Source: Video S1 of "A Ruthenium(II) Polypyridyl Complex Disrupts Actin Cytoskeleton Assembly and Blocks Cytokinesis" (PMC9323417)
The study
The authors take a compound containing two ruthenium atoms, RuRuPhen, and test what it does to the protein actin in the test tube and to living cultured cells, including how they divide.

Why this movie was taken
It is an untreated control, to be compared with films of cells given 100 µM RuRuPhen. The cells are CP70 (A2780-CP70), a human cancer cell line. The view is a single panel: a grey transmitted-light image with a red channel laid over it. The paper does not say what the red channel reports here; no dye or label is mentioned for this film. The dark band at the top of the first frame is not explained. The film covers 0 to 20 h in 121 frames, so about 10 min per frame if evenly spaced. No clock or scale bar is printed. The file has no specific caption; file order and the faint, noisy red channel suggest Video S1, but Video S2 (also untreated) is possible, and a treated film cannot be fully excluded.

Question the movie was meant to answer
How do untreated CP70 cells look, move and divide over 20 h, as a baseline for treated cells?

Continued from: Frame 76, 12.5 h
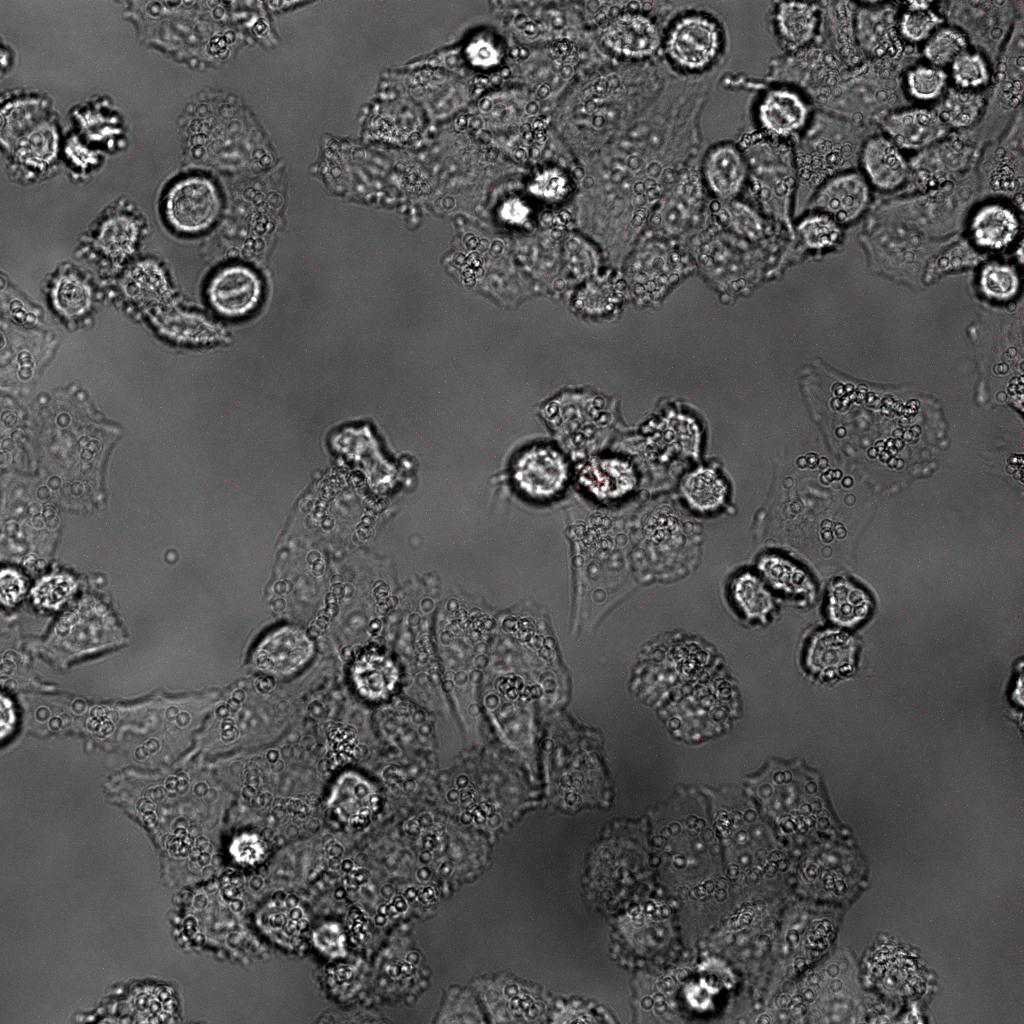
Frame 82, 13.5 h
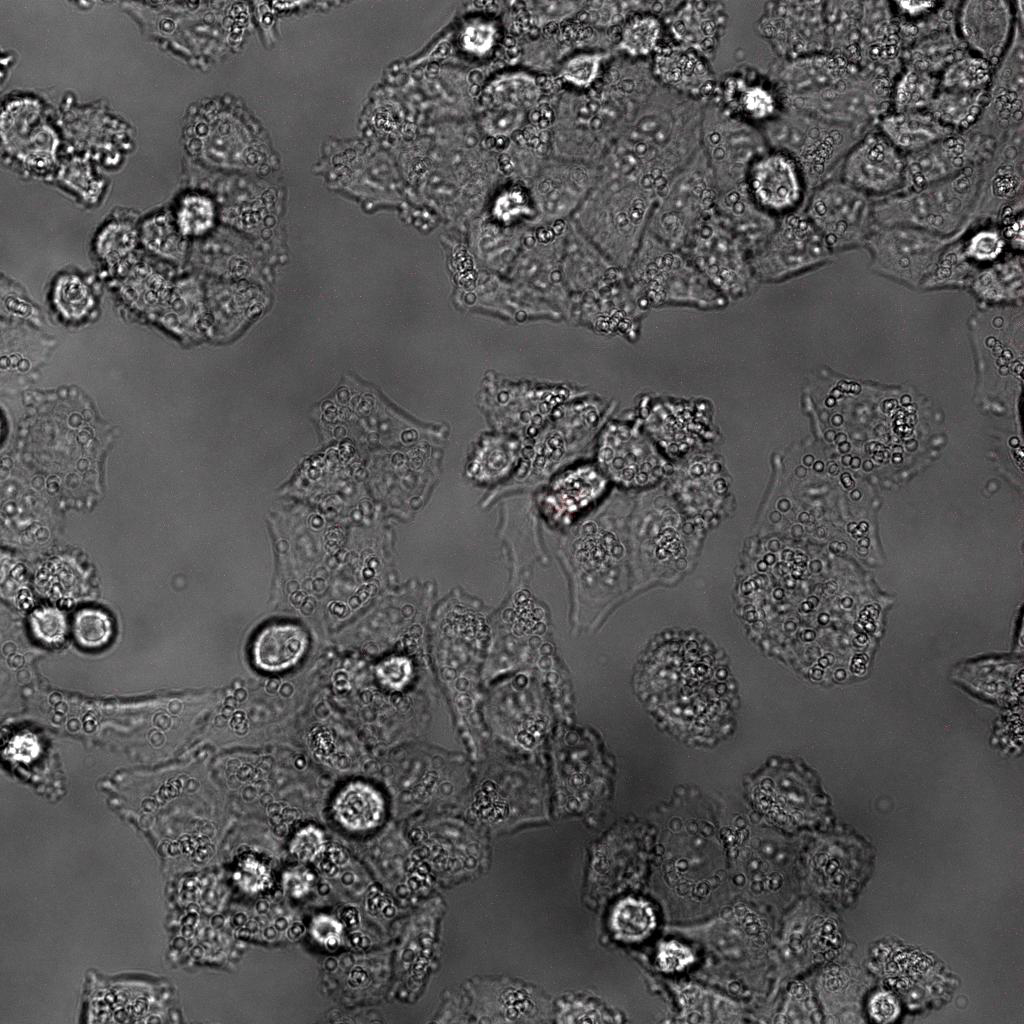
CP70 cells now show whole mitoses step by step. At the left edge, a flat cell began drawing in by 12.7 h, was a sphere at 13.0 to 13.2 h, carried a metaphase-like bar at 13.3 h and was two cells by 13.5 h. In the left island, one barred cell split by 12.7 h. Its neighbour showed a bar then, elongated at 12.8 h and was paired by 13.0 h, as anaphase spindle elongation followed by ring constriction would produce. Rounding thus takes longer than cleavage.

Respreading is also efficient. The four daughters right of the fluorescent cluster flattened into one sheet, probably as renewed protrusion and adhesion replaced the contracted cortex. The sphere beside the clumps split by 12.8 h and its daughters have flattened. The clump-bearing cell has become elongated, so it is not rigidly arrested.

The far-left lobed cell is flattening, in two parts, so blebbing during division now fits better than apoptosis. In the lower island, the bottom-edge sphere and the round daughter of the slow 10.5 h division remain unspread, while an oval cell above them is still rounding slowly.

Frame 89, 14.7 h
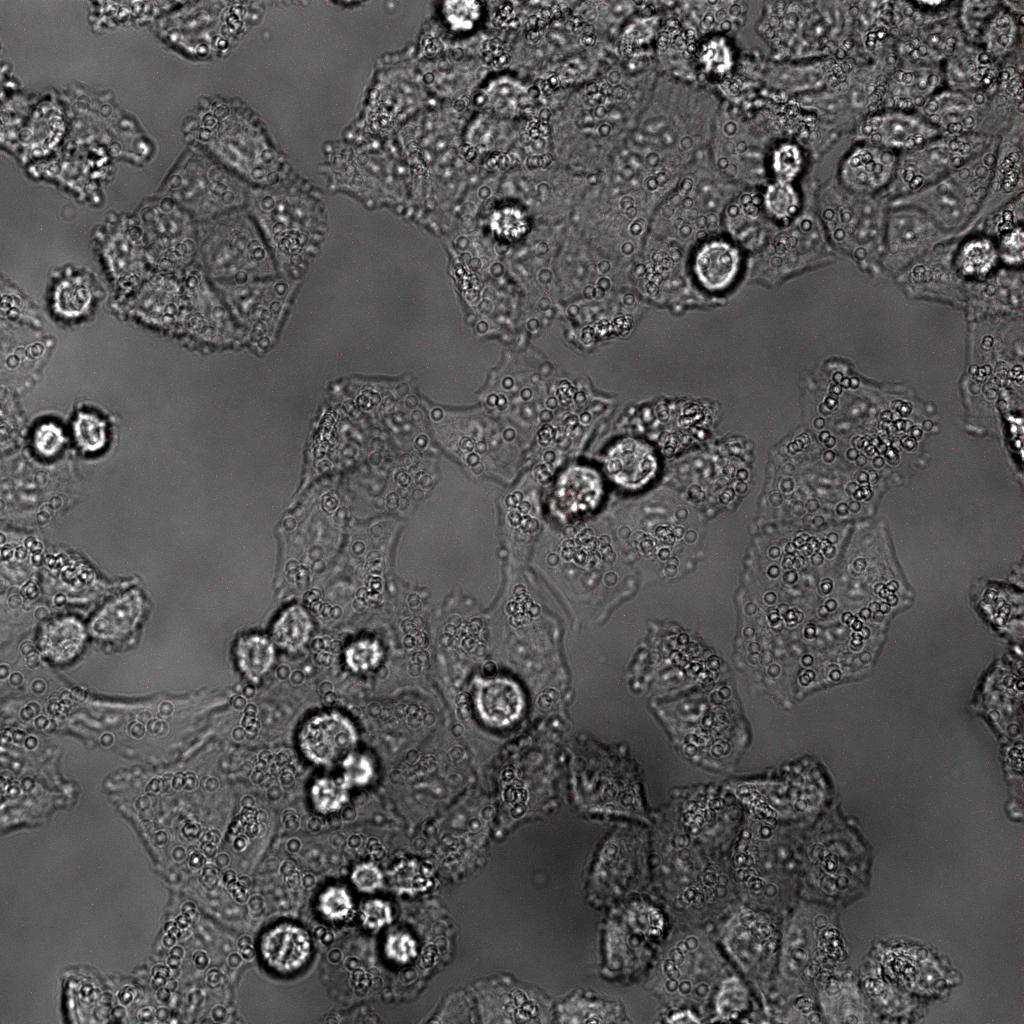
CP70 cells pass through another wave of mitosis with little delay. At far left, a cell still flat at 14.0 h was a sphere by 14.3 h and two cells by 14.7 h, so cortical rounding through ring constriction can take about 40 minutes. In the lower-right island, a cell rounded by 13.8 h, split by 14.2 h and had flattened daughters by 14.7 h.

The lower island's oval cell, which I called slowly rounding, was already near cleavage: it was pinched at 14.0 h and its daughters are now flattening. Several neighbours have rounded, one with a metaphase-like bar. Respreading varies: an upper-island pair that split by 13.7 h is still round an hour later, perhaps because crowded daughters find little free substrate. In the lower island, the round daughter of the 10.5 h division flattened by 13.7 h, about three hours after its birth, so a long wait need not be fatal; the bottom-edge sphere remains unspread.

The clump-bearing cell and its neighbour are now dark-rimmed spheres, probably entering mitosis together. If the former divides, the clumps are not blocking its cycle.

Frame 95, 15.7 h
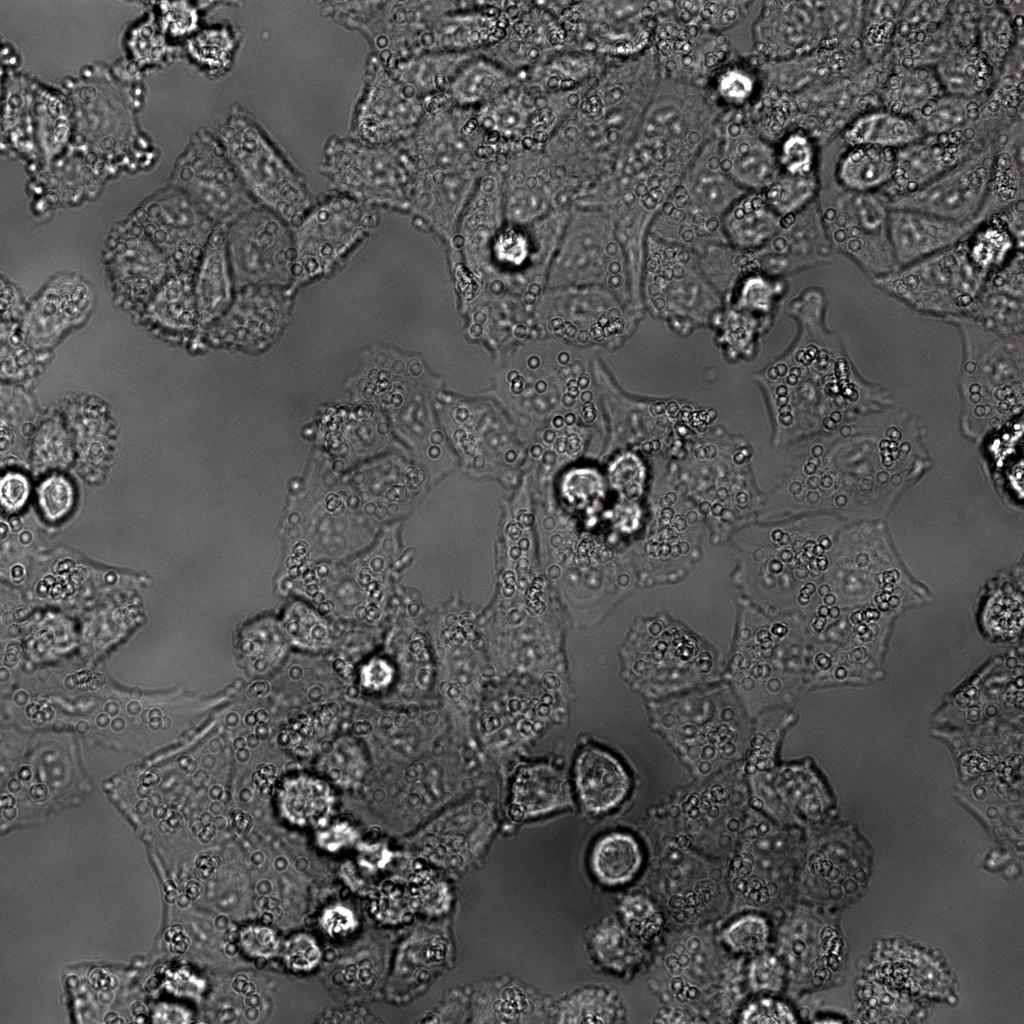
CP70 cells keep cycling, and cleavage remains the quick step. The lower island's sharply rimmed sphere split by 14.8 h; its daughters blebbed until about 15.2 h, then merged into the sheet, so transient blebbing can accompany healthy mitotic exit, probably as cortical contractility relaxes and adhesions reform. At far left, another cell was spherical by 15.2 h and paired by 15.7 h. Rounding can also be abrupt: beside the lower gap, a flat oval cell at 15.5 h is now a sphere, while its neighbour draws in and thickens, probably entering mitosis.

The clump-bearing cell and its companion have diverged. The companion divided by 15.0 h, but the former remains round without clear cleavage. The granular bodies crowding the contact zone are probably the clumps themselves, slipping off that cell toward one of the companion's daughters, which supports loosely attached debris.

One daughter of the slow upper-island pair has flattened while the other stays bright. At far left, a small cell that had stayed compact since about 8 h spread abruptly by 15.2 h, so even very long delays can end. The lower island's bottom-edge sphere still has not respread. At upper left, an elongated cell now bridges two islands.

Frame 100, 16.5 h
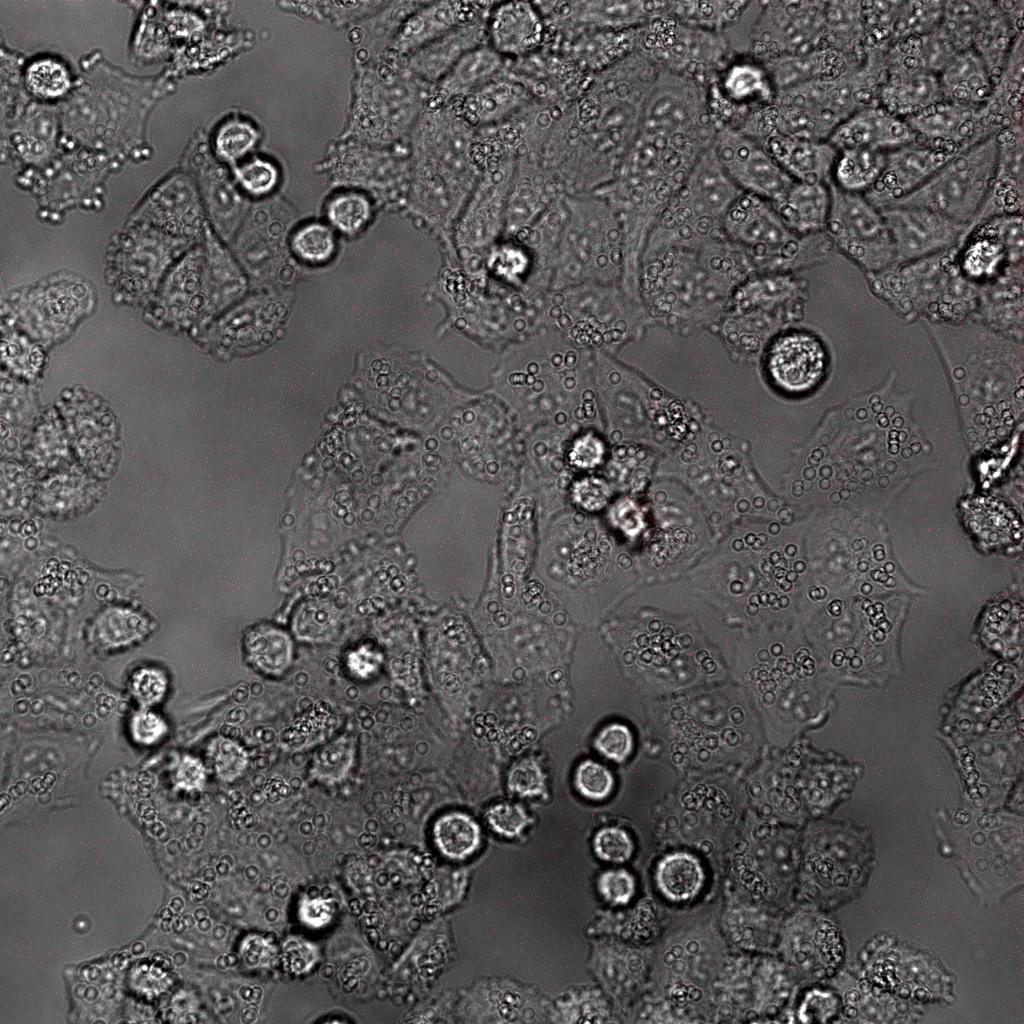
CP70 cells are in another burst of division, and mitosis overrides their contacts with neighbours. The elongated cell bridging the upper-left islands was a sphere by 16.0 h and two cells by 16.3 h, so the bridge was temporary. Its flat neighbour rounded by 16.2 h and has now split. All three cells at the lower gap divided by 16.3 h. One crossed by a metaphase-like bar at 16.2 h was a pair ten minutes later, but its daughters lay along the bar's line, so the spindle or the pair probably turned. Two more spheres have formed there, and the spiky granular cell rounded within minutes at about 16.3 h.

The round cell that carried the clumps divided by 16.2 h. It appears to be the daughter that had stayed unspread since 4.8 h, so long failure to flatten did not stop its cycle. The clumps had just slid off it and now sit on one of its companion's daughters.

Earlier daughters at far left have flattened. Several bright round cells in the lower island shifted to its margin, probably loosely attached, and a larger sphere among them divided by 16.2 h. The old sphere at the bottom edge stays unspread.

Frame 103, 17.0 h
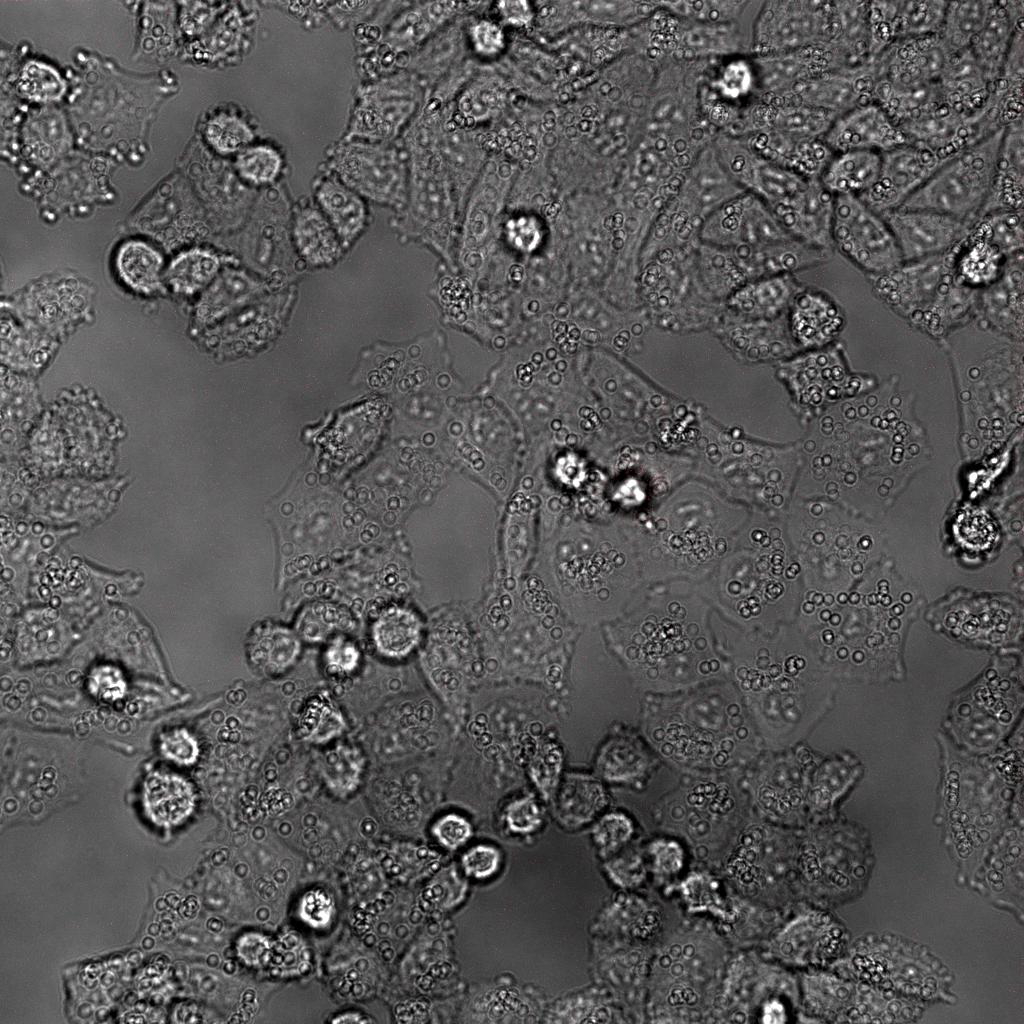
CP70 cells finish another round of mitosis, and some daughters now close gaps in the sheet. The spiky granular cell was two cells by 16.7 h, about 20 minutes after rounding, and both daughters are already angular and flattening. At the lower gap, one sphere elongated at 16.7 h while the other showed a metaphase-like bar, yet both were paired by 16.8 h, as fast anaphase and ring constriction would produce.

Earlier daughters on opposite sides of that gap respread toward each other and now touch, bridging the channel above it. Protrusion into free substrate and new cell-cell contacts probably drive this, so division helps the islands merge. One upper-left pair has flattened against its neighbours, while the other still lags.

New mitotic candidates are a lower-island cell, drawn in at 16.7 h and spherical by 16.8 h, and a right-edge cell. A large sphere also appeared abruptly at the lower island's left margin; it may have rounded there or drifted in. The old bright sphere remains unspread.

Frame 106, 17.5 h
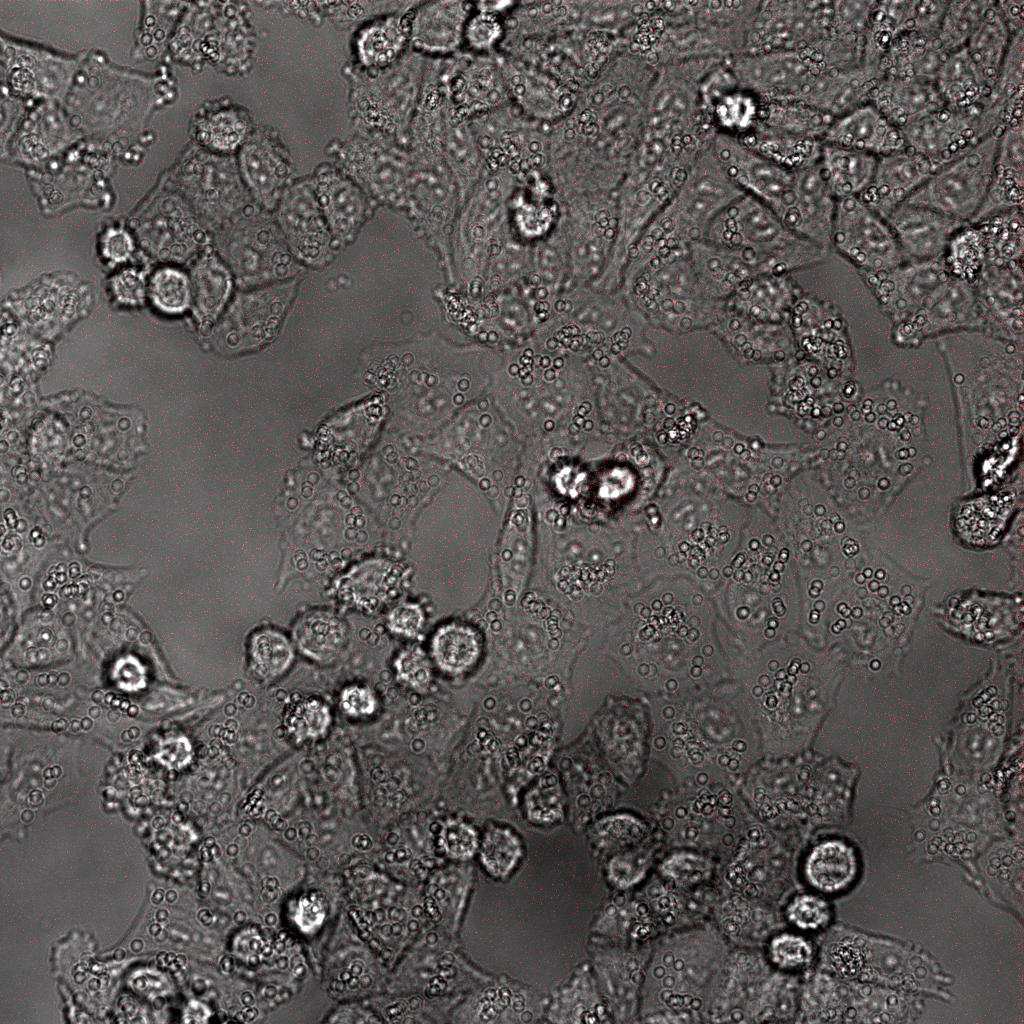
CP70 cells still take only about half an hour from rounding to cleavage, and daughters begin respreading soon afterward. The large sphere at the lower island's left margin was mitotic rather than a drifting cell: it cleaved amid heavy blebbing by 17.2 h, its daughters had spiky margins by 17.3 h, and both are now flattening. In the lower-right island, a flat, angular cell was a sphere by 17.2 h and is now a pair; its neighbour, spherical by 17.3 h, carries a metaphase-like bar.

Mitosis also recurs among neighbours. The lower island's upper sphere split by 17.2 h, the flat cell beside it balled up by 17.3 h, and another above is drawing in, perhaps reflecting shared lineage. In the left island, a sphere divided by 17.3 h.

Some cells fare differently. An upper-island bright sphere elongated, then became lobed with small bodies beside it, possibly apoptosis. The clump-bearing body now touches the bright body beside it, and neither has spread.

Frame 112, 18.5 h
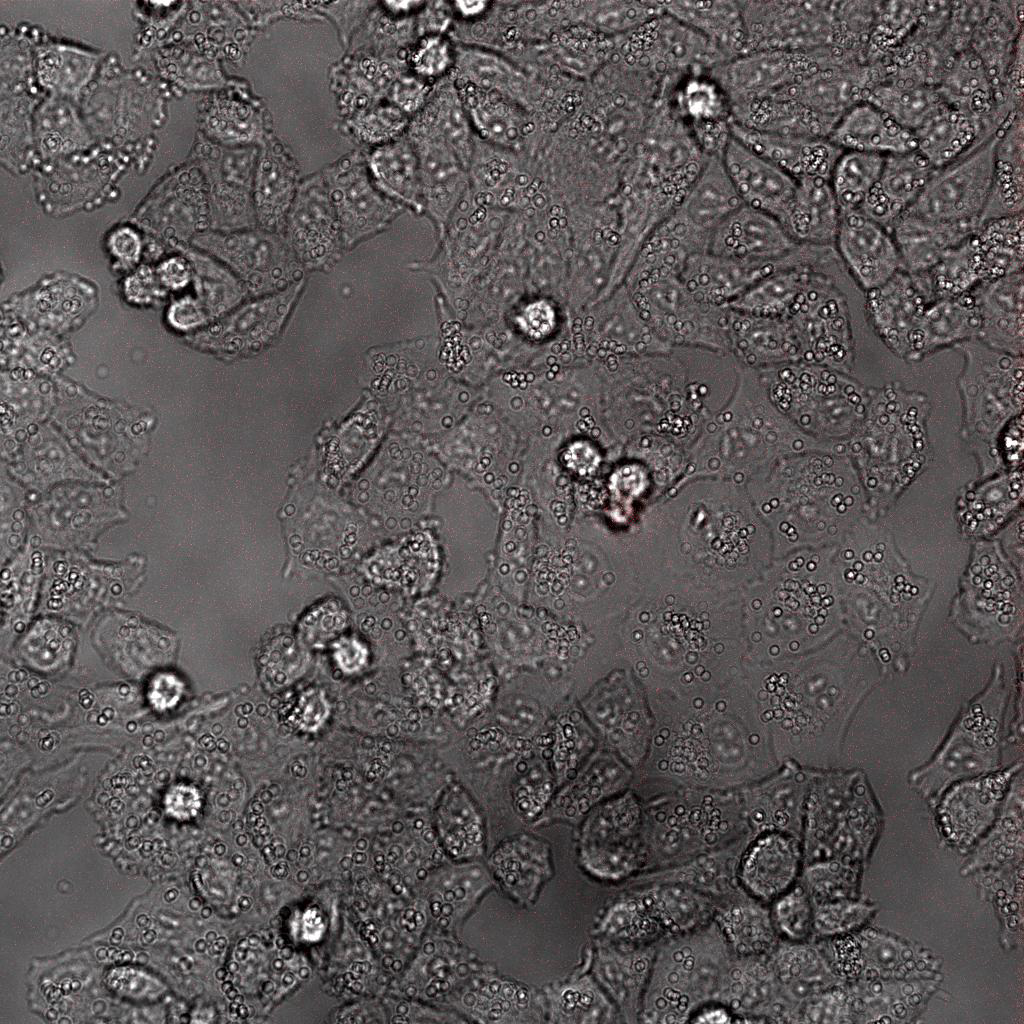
CP70 cells complete several more mitoses in near step and respread almost at once, so round cells become sheet within the hour. In the lower island, a sphere elongated at 17.7 h and was two cells by 17.8 h; these daughters and an adjoining earlier pair had flattened into a ruffled patch by 18.3 h. The cell above was spherical at 17.7 h and cleaved by 18.0 h. Its daughters now press so closely together that their boundary is hard to see, probably overlap, although failed abscission cannot be excluded. The barred lower-right cell also divided by 17.8 h, confirming metaphase, as did a left-island sphere, one of whose daughters now spreads as a crescent.

The upper-island lobed body lost its lobes and drifted steadily over its neighbours as a compact sphere, so it is poorly attached and my apoptosis reading is weaker. The fluorescent clumps now hang outside the adjacent sphere, supporting adherent debris. Several old bright spheres remain unspread.

